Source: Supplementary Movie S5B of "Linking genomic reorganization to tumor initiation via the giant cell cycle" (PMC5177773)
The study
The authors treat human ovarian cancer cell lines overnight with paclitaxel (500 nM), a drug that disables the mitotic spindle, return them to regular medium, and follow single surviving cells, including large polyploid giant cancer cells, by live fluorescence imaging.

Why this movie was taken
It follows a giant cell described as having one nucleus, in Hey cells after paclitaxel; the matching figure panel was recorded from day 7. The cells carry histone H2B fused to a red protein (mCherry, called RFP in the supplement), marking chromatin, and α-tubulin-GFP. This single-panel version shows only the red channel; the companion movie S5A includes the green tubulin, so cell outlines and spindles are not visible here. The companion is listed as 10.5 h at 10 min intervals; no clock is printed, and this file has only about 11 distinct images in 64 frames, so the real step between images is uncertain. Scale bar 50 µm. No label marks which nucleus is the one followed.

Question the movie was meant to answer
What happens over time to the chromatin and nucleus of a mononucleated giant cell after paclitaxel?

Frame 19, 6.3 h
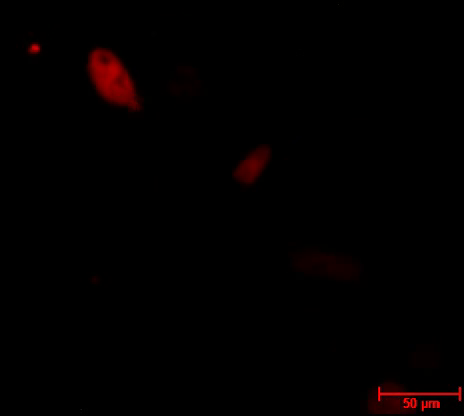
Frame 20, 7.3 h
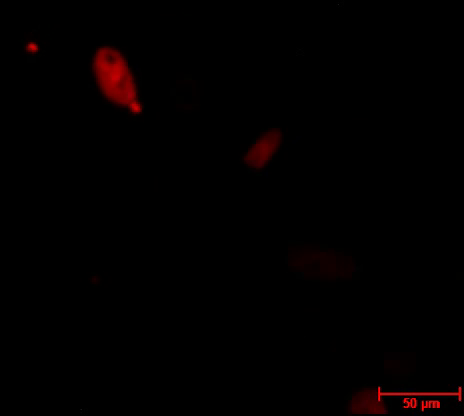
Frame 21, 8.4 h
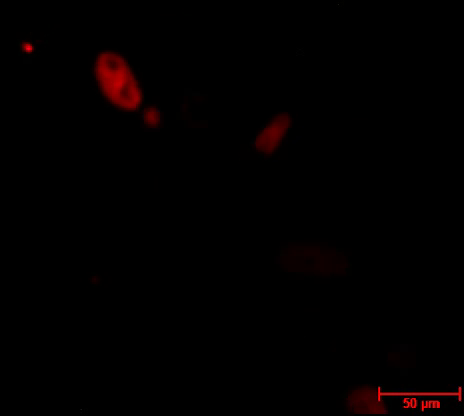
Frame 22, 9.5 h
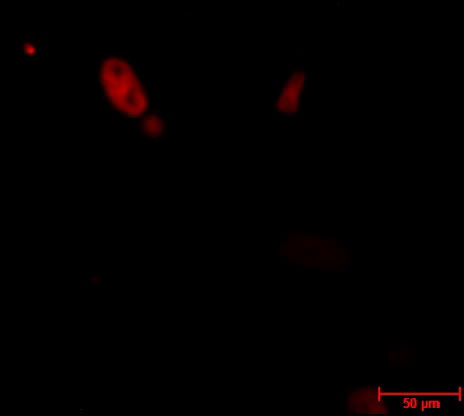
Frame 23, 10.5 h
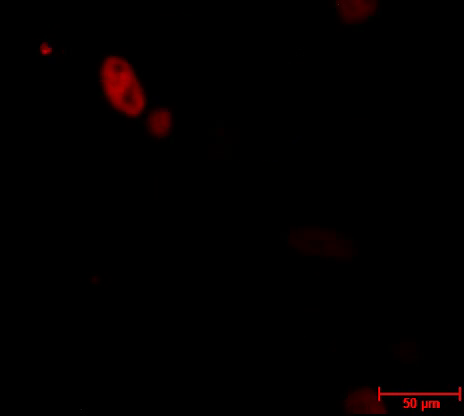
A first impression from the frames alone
The apparent bud gains H2B for 20-30 min while its supposed parent loses none. Seen: the body is compact and joined or pressed to the giant's rear at 7.3 h. A dark gap separates them by 8.4 h, and the body then widens step by step into a small, smooth nucleus. Notes: its H2B total goes from about 8% to 17% of the giant's, while the giant's stays level. Knowledge: a pinched-off bud should conserve the combined total, and replication or histone synthesis is too slow for this rise. Inference: most of this chromatin was probably hidden, out of focus or overlapped before, so images that resemble amitotic budding may show a second nucleus emerging. This bears directly on the claim the movie was made to support.

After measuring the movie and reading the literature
Giant cell's supposed bud may be another cell
In one movie published as a giant cancer cell budding off a small daughter nucleus, the small nucleus doubles its visible chromatin signal in 20 minutes without the giant dimming, and then sits in a cell with far less green tubulin than the giant, so it may be a separate cell, although nobody sees that cell arrive.

The movie is published as a giant nucleus pinching off a small one without a spindle. The first reader noticed that the small body gains histone signal while the giant loses none. In this single event that is confirmed: after a gap opens the body goes from 8.2% to 16.6% of the giant in 20 minutes while the giant stays level, and its area doubles at constant peak brightness.

What this means is untested. No cell is seen arriving, the spike looks continuous with the giant's tapered pole, and the combined signal is conserved between the last joined and first separated frames. Those fit a bud. Against a bud, the giant held about 200,000 units for 16 frames, rose to 219,500 as the spike appeared, and returned to 203,000, having lost nothing overall. During those same frames a dark nucleolar hole in its lower pole filled with light and then reopened, which suggests overlapping chromatin. The later doubling, though, happens beside the giant, and the body afterwards dims and brightens several-fold, so focus and flattening contribute and histone totals alone cannot decide parentage.

The companion green channel adds a second test. The body comes to lie in a thin bipolar cell whose perinuclear tubulin-GFP is 0.05-0.23 of the giant's before mitosis and about 0.3 when rounded. Three sister pairs in untreated cells differ too when judged by medians (0.24-0.98), because thin cells read low; by the 90th percentile they match to about 0.7-1.0, while this cell is 0.10-0.18 before mitosis and up to 0.42 during it. The body also casts no dip in green where the giant's nucleus does, in one profile per frame. Another dim cell visibly crosses the giant's process earlier.

Elsewhere the picture is mixed: 2 of 2 departed nuclei in S3A have low GFP, at least one released body in S6A carries much more, and S7 was not measurable. I therefore claim nothing about budding in general. For this event I favour a separate cell (about 60%) over a true bud (about 28%) or an expelled micronucleus (about 12%).

The paper's text passages and Figure 2d report only nuclear areas. The nearest opened study describes both budding and entosis in such giants, so a cell-in-cell source is a known kind of event. New here is only the bookkeeping for one published example. Two-colour mixing, photoconverted H2B, or confocal stacks with a membrane marker would settle it.

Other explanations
1. True amitotic bud, the authors' reading (about 28%). For: continuous spike, tapered pole, total conserved at frames 20-21, no arriving cell seen, GFP ratio rising towards mitosis. Against: no loss relative to frames 1-16, nucleolus filling, dim cell body, no green dip.
2. Pre-existing small nucleus or micronucleus within the giant, expelled (about 12%). For: overlap and gain without loss. Against: low GFP; no dip; giant's baseline without it.
3. Measurement artefact in the post-21 doubling (focus, flattening, clipping; contributes with about 80% probability, compatible with any origin). For: the same body later falls about 24% and then doubles. Against as sole cause: refocusing alone should raise the peak and shrink the area, but area rose at constant peak.
4. Replication or new histone in 20 min: about 1%; too fast (knowledge).
5. Splice, bleaching or gain change: under 2%; neighbour, debris and giant stable.

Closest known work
Nearest opened: PMC9957731 (passages), 2023 live imaging of PGCC organoids with membrane marker and H2B-mCherry. Same: reports both nuclear budding and entosis/intracellular cells in PGCCs, so cell-in-cell sources are known. Differs: treats budding as real, and the passages read do not reassess the 2016 movie. Its budding sequence is evidence that budding can occur.
PMC5177773 (source, passages): same event, read as budding.
PMC11394378 (passages): commentary supporting amitosis; quotes early scepticism; no overlap or GFP test in passages read.
Abstracts only: PMC8334289, PMC12904004 (budding/neosis reported after irradiation), PMC5505699 (mitotic entosis).
Left as new: the intensity bookkeeping and the tubulin-GFP mismatch for this one published event. Six title/abstract searches found no such test; that is a limited search.

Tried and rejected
Registration of the giant to map excess light: first optimiser failed; second shows the filled hole but its sums are too scale-sensitive to use, and its lower-pole excess varies in sign between frames (for example +10.6 at 18, -14.7 at 21). A faint ring right of the giant (frames 17-21) was considered as the incoming cell; its path differs from the body's. No arriving nucleus before frame 17 at 15x gain. S6A counts against a general rule: its first released body carries substantial GFP (90th percentile 52.9 v 82 at frame 97, about 0.65; 42 v 128 at 151), while another reads 15 v 128; identity between frames was not tracked. S7 bodies too small. My first draft quoted only the best-matched S1 sisters; the full range is now given.

